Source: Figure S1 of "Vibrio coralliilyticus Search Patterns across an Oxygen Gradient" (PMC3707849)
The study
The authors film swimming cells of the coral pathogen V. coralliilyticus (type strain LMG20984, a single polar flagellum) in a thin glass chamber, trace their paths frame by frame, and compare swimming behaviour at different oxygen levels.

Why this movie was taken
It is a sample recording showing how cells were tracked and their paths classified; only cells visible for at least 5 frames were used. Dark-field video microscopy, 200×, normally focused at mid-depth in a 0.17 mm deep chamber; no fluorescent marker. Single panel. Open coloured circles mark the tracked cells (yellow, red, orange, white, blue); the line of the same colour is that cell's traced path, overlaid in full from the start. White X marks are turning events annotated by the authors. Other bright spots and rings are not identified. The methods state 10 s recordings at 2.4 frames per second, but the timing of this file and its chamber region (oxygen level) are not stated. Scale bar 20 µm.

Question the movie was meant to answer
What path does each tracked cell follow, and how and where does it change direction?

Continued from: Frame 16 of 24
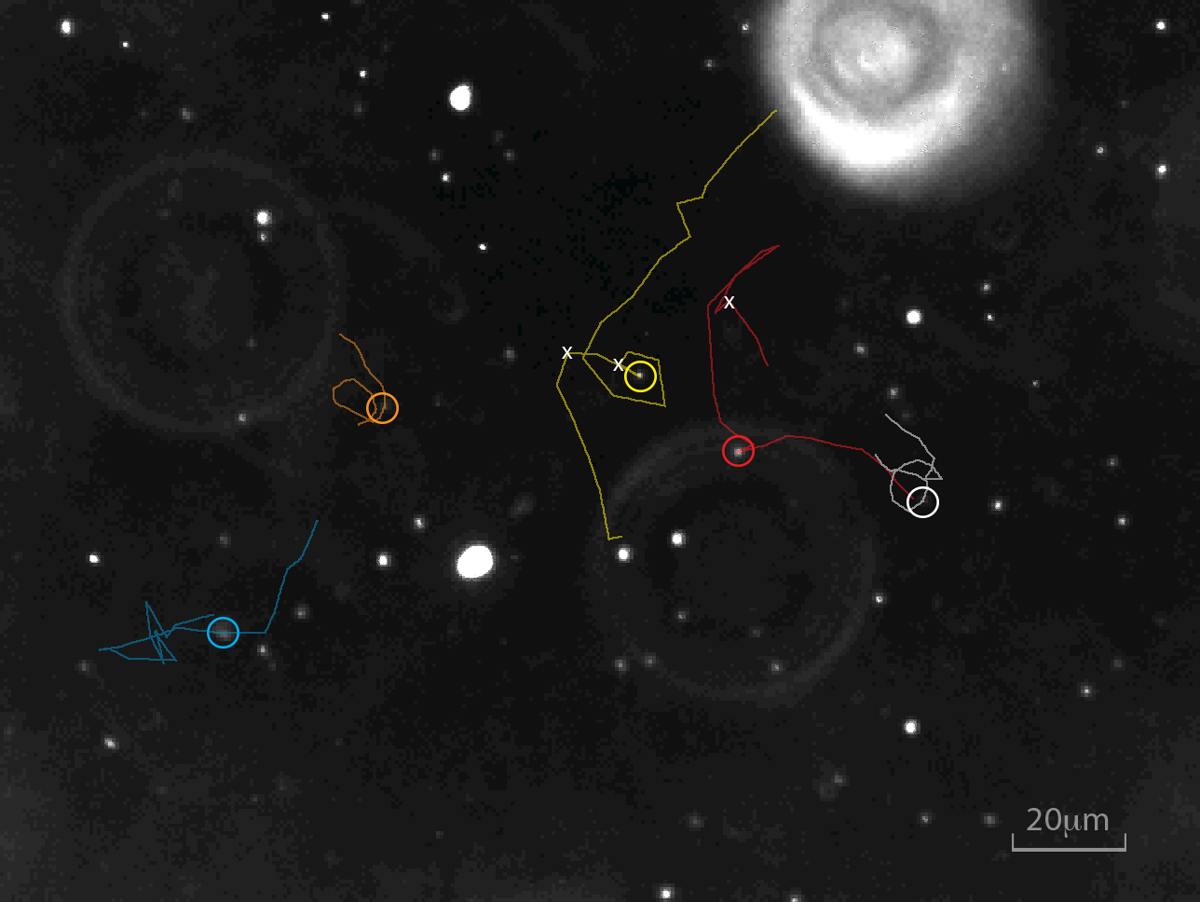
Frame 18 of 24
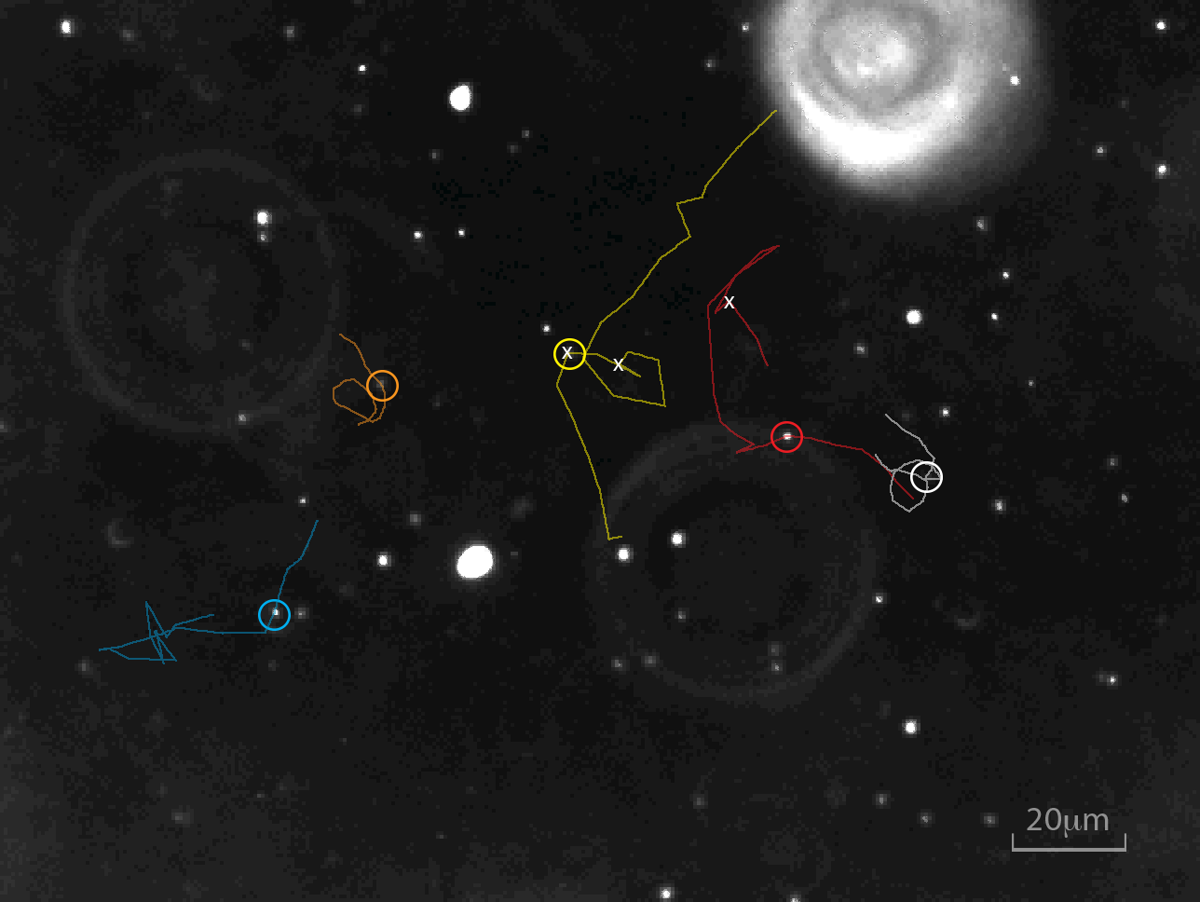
The cell from the large object has left its same-sided loop by reversing. It turns by almost 180° and covers about 8 µm back along its incoming line, then bends some 30° over another 5 µm to an author-marked turn. A motor switch explains this better than continued steered curving. It blurs on the way and the authors' mark covers it at the turn, so its last position is uncertain.

The cell on the central track also nearly reverses, turning about 165° and covering roughly 5, then 4 µm. Following last interval's 130° turn, this probably means a brief backtrack between two switches.

The cell on the zigzagging track runs about 7 µm, then turns 60–70° and covers 4 µm as it sharpens into focus, so a flick or vertical swimming is possible.

The isolated looper and the faint cell in the other looper's circle, about 95 µm apart, move 1.5–3 µm per step in almost the same direction. Other slow, untracked spots tend the same way too, but by only about 1 µm per step. A weak shared drift therefore probably adds to the loopers' motion without accounting for all of it; spots that stay fixed may be stuck to the glass.

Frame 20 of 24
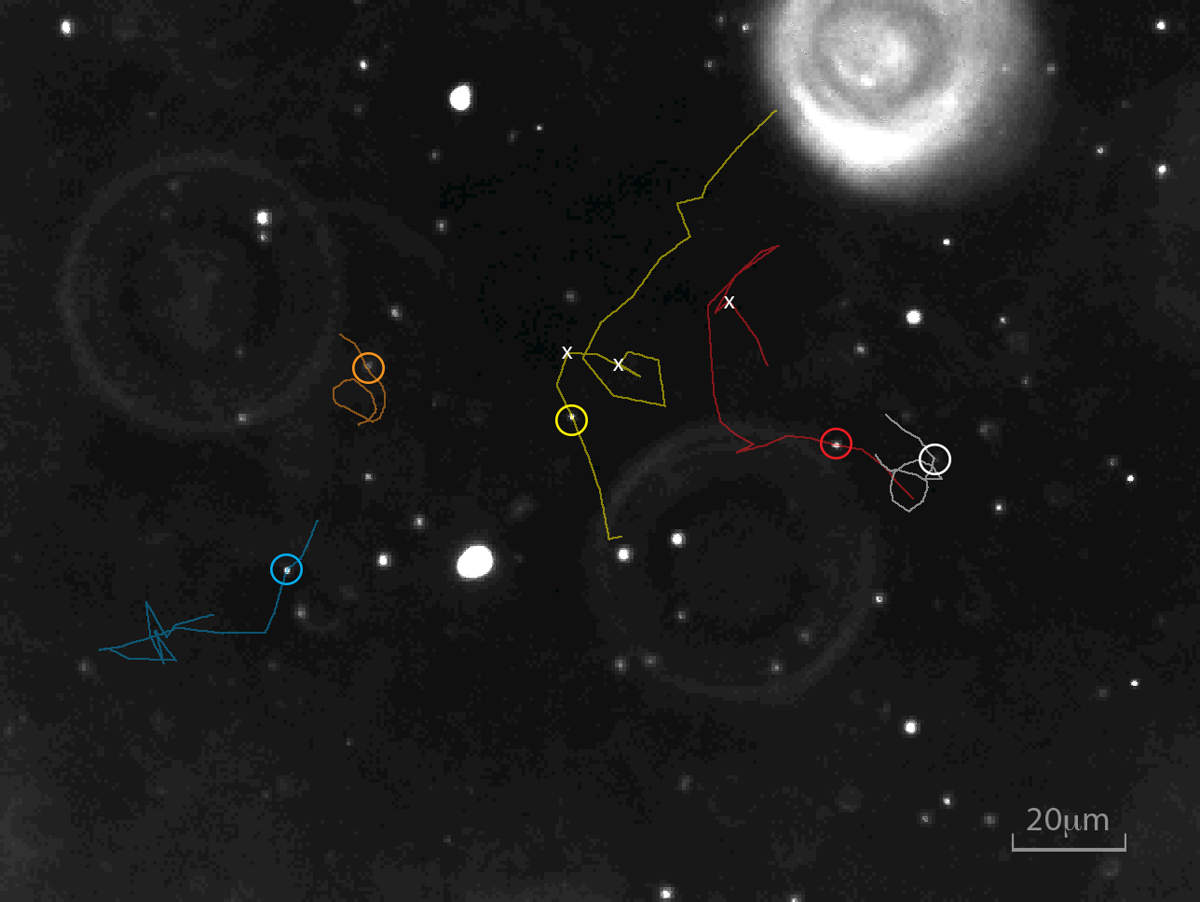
The three faster cells are now in runs, their motors probably holding one direction, so this interval shows more travel than searching turns. The cell from the large object leaves its marked turn about 70° off its incoming line, then bends another 40° and covers roughly 6 µm in each step. Neither turn retraces its path, so a flick or gradual steering is likelier than a simple reversal. It changes from a diffuse spot to a compact point, so it is probably also moving through depth.

The central cell keeps one heading at about 4.5 µm per step, supporting the idea that its last near-reversal ended a brief backtrack. After its 60–70° turn, the zigzagging cell runs almost straight, covering 4–5, then 3–4 µm.

The two looping cells still move only about 2 µm per step, but their headings now differ by about 45–90°. That weakens the suggestion of one shared flow carrying both, although their faint images make such short steps uncertain.

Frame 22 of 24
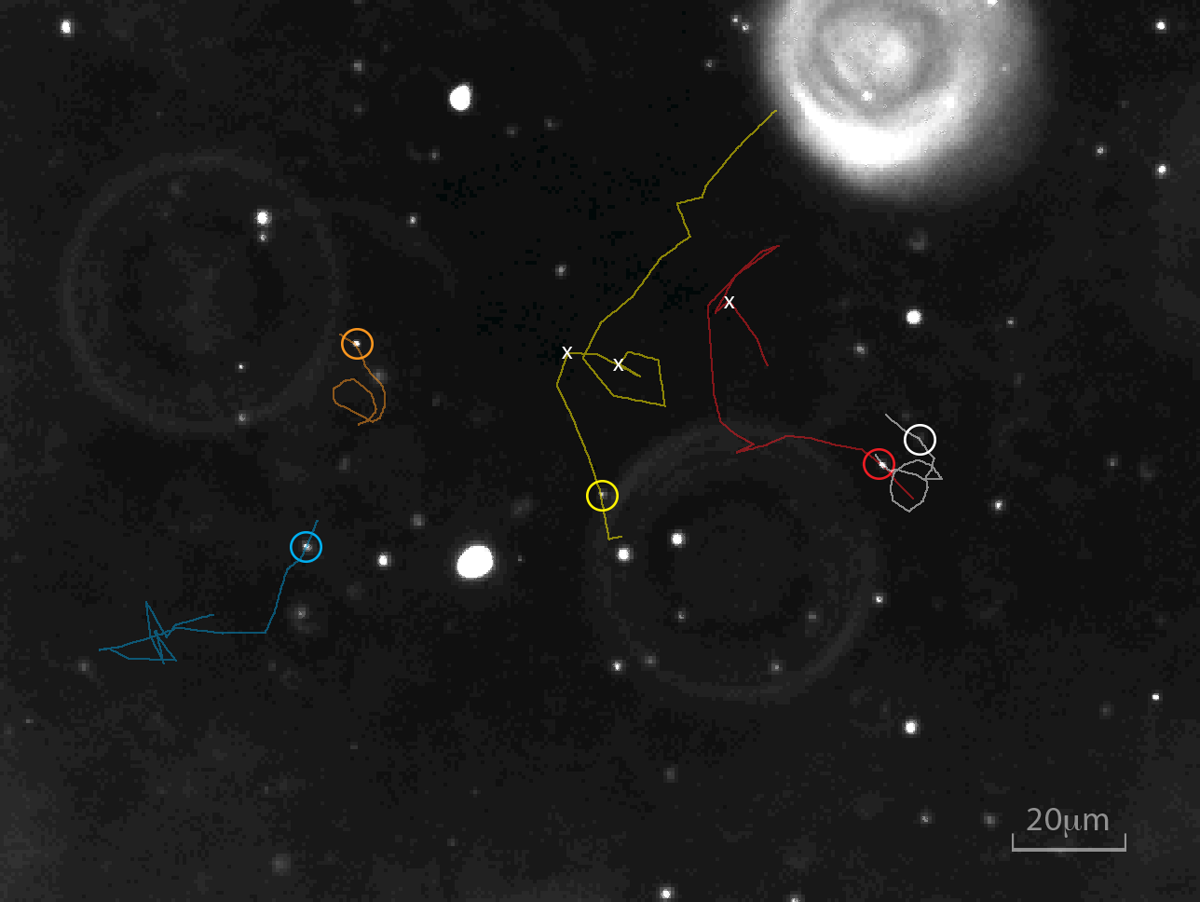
The three faster cells are extending their runs, which suggests that each polar motor kept the same rotation direction. The cell from the large object swims almost straight at about 8, then 6–7 µm per step. If the stated frame rate applies, that is roughly 16–19 µm/s, close to its opening run, so its looping and reversals did not lastingly slow it. It blurs on the way, probably swimming through depth.

The central cell bends only about 20° over roughly 5, then 3.5 µm while sharpening. The zigzagging cell veers about 35°, then most of the way back, at just under 3 µm per step. Such mild bends fit Brownian rotation or steering without a reversal.

The two looping cells move 1.5–3 µm per step along similar headings again, but one slows while the other speeds up. The central cell, about 8 µm away in projection, heads nearly opposite to its looping neighbour. Shared flow therefore remains possible but unproven.

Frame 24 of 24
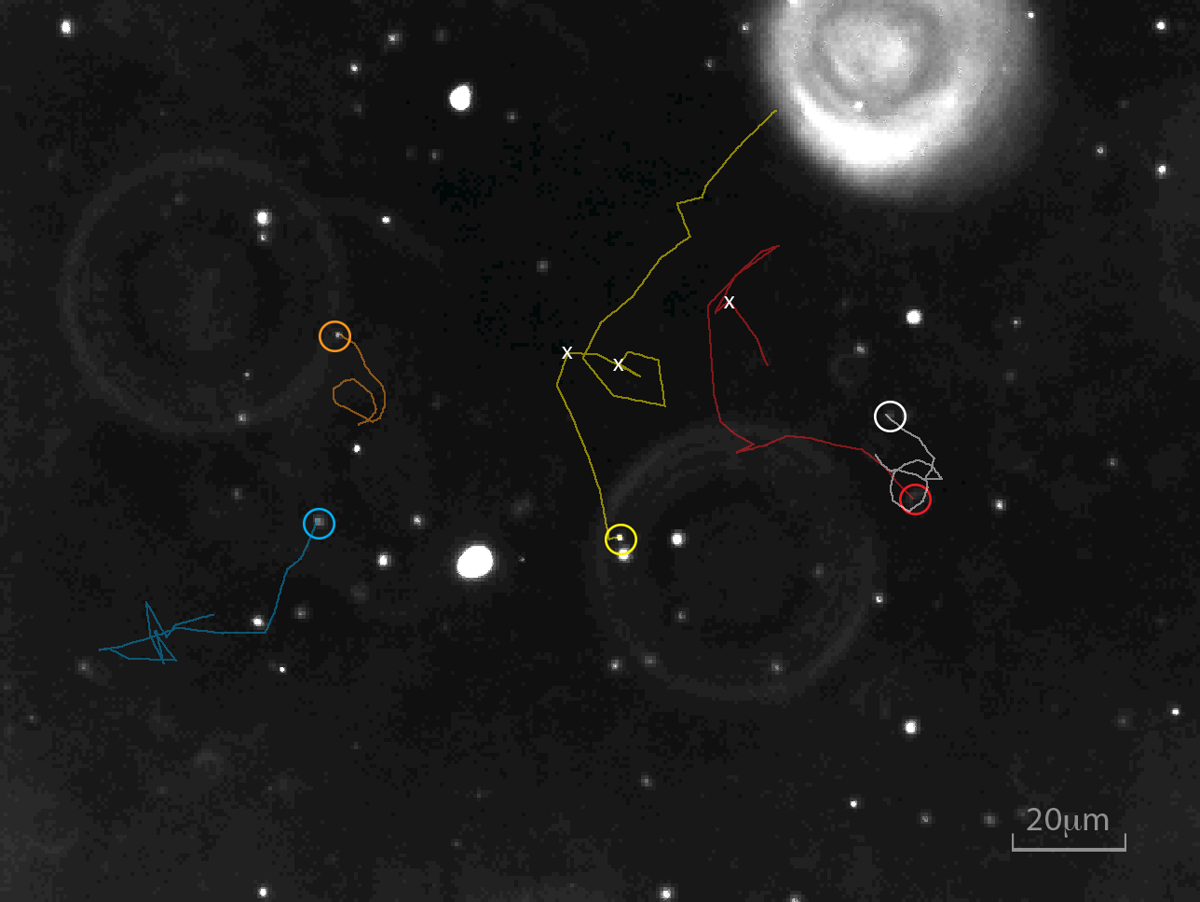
The cell from the large object ends its run with a sideways turn. After another 7–8 µm it swings roughly 90–95° and advances only about 2 µm while staying compact. It does not retrace its path, so a flick is possible, but a brief backward run between frames or swimming in depth could also shorten the step. The track ends too soon to tell.

The cell on the central track still holds its line at about 5.5, then 3 µm per step, and the one on the zigzagging track keeps its general heading at about 1.5–3 µm. Both blur, so some of their slowing may be vertical travel rather than weaker thrust.

The two loopers move in broadly the same direction at about 2 and 3.5 µm per step, so weak shared drift remains possible for them.

Overall, the cell from the large object, followed continuously, combined runs, a same-sided loop and a near-reversal. The central and zigzagging tracks show near-reversals and wider turns as well, as expected of single-flagellum swimmers, but each may join two cells partway. Flicks remain inferred and oxygen's influence cannot be judged.

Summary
Each *V. coralliilyticus* cell explores by turning one polar flagellum: steady rotation gives runs, and a motor switch can reverse the swim. In the related *V. alginolyticus*, hook buckling at the start of forward swimming adds a flick averaging about 90° (PMC4640873). Neither flagella nor flicks are resolved here. At the stated 2.4 frames per second, 24 frames span about 9.6 s, matching the stated recording length, though this file's timing is unconfirmed.

The cell from the large object is followed continuously. It opens with a run of about 21 µm/s, turns repeatedly to one side at frames 10–16 (3.8–6.3 s), reverses near frame 16, then runs again, ending about 80 µm from its start. The central cell reverses by frame 8 (2.9 s) and retraces in projection by frame 10, then sinks out of focus; from frame 12 its track probably follows another cell. The zigzagging cell nearly reverses at frames 4 and 6. At frame 12 it meets a brighter neighbour, so its later turn and exit may belong to either cell. Two slower tracks loop. One follows a single cell and nets 16 µm; the other loses its cell around frames 5–7 and probably continues on a second.

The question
The movie answers this partly. Complete paths are secure for the cell from the large object and the isolated looper; the other three tracks have a probable or possible change of cell. Direction changes are best shown by the first cell's loop and reversal (frames 10–18), the central cell's outward run and retrace (frames 6–10) and the zigzagging cell's early reversals (frames 3–7). Only three turns carry author marks, two on the first cell and one on the central cell, although the traces contain many more.

How cells turn is inferred from geometry. Flagella are unresolved, sampling is too slow to separate flicks from brief paired switches, and depth motion distorts angles and speeds. The central cell's retrace, compact outward and blurred back at the same projected place, shows that a near-180° turn need not be a true retrace in three dimensions. Oxygen's effect cannot be judged.

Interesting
1. Turning has a shared handedness. The first cell makes six turns to the same side before reversing (frames 10–16), both looping tracks bend the same way, and so do about 26 of 30 slow paths across the field, most of them untracked by the authors. Independent flicks should vary in side, so swimming near a surface, which makes *Pseudomonas aeruginosa* paths more circular (PMC5155295), is a candidate. Confidence is moderate for the bias and low for the cause, because the depth is unknown. Three-dimensional tracking near and far from each glass face would test this.

2. Apparent sudden turns and leaps can be changes of cell. The central track's 15 µm step at frames 11–12 lands on an out-of-focus cell that was already approaching, and the zigzagging track's reversal at frames 12–13 follows a meeting of two cells. Confidence is fairly high for the first and moderate for the second. Faster recording, or following cells through focus, would settle identity and so protect estimates of speed and turning.

3. The slow tracks, at about 5 µm/s, fall below the 10 µm/s used elsewhere to call *V. coralliilyticus* motile, although that study also required diffusive movement to call a cell non-motile (PMC8630044) and these paths curve persistently. Slow spots share a weak drift of about 1 µm per step during frames 13–19, but the loopers move two to three times as far and the common handedness remains after subtracting it. Weak swimming plus drift is therefore likely. Confidence is moderate. Non-motile mutants or tracer beads would measure drift.

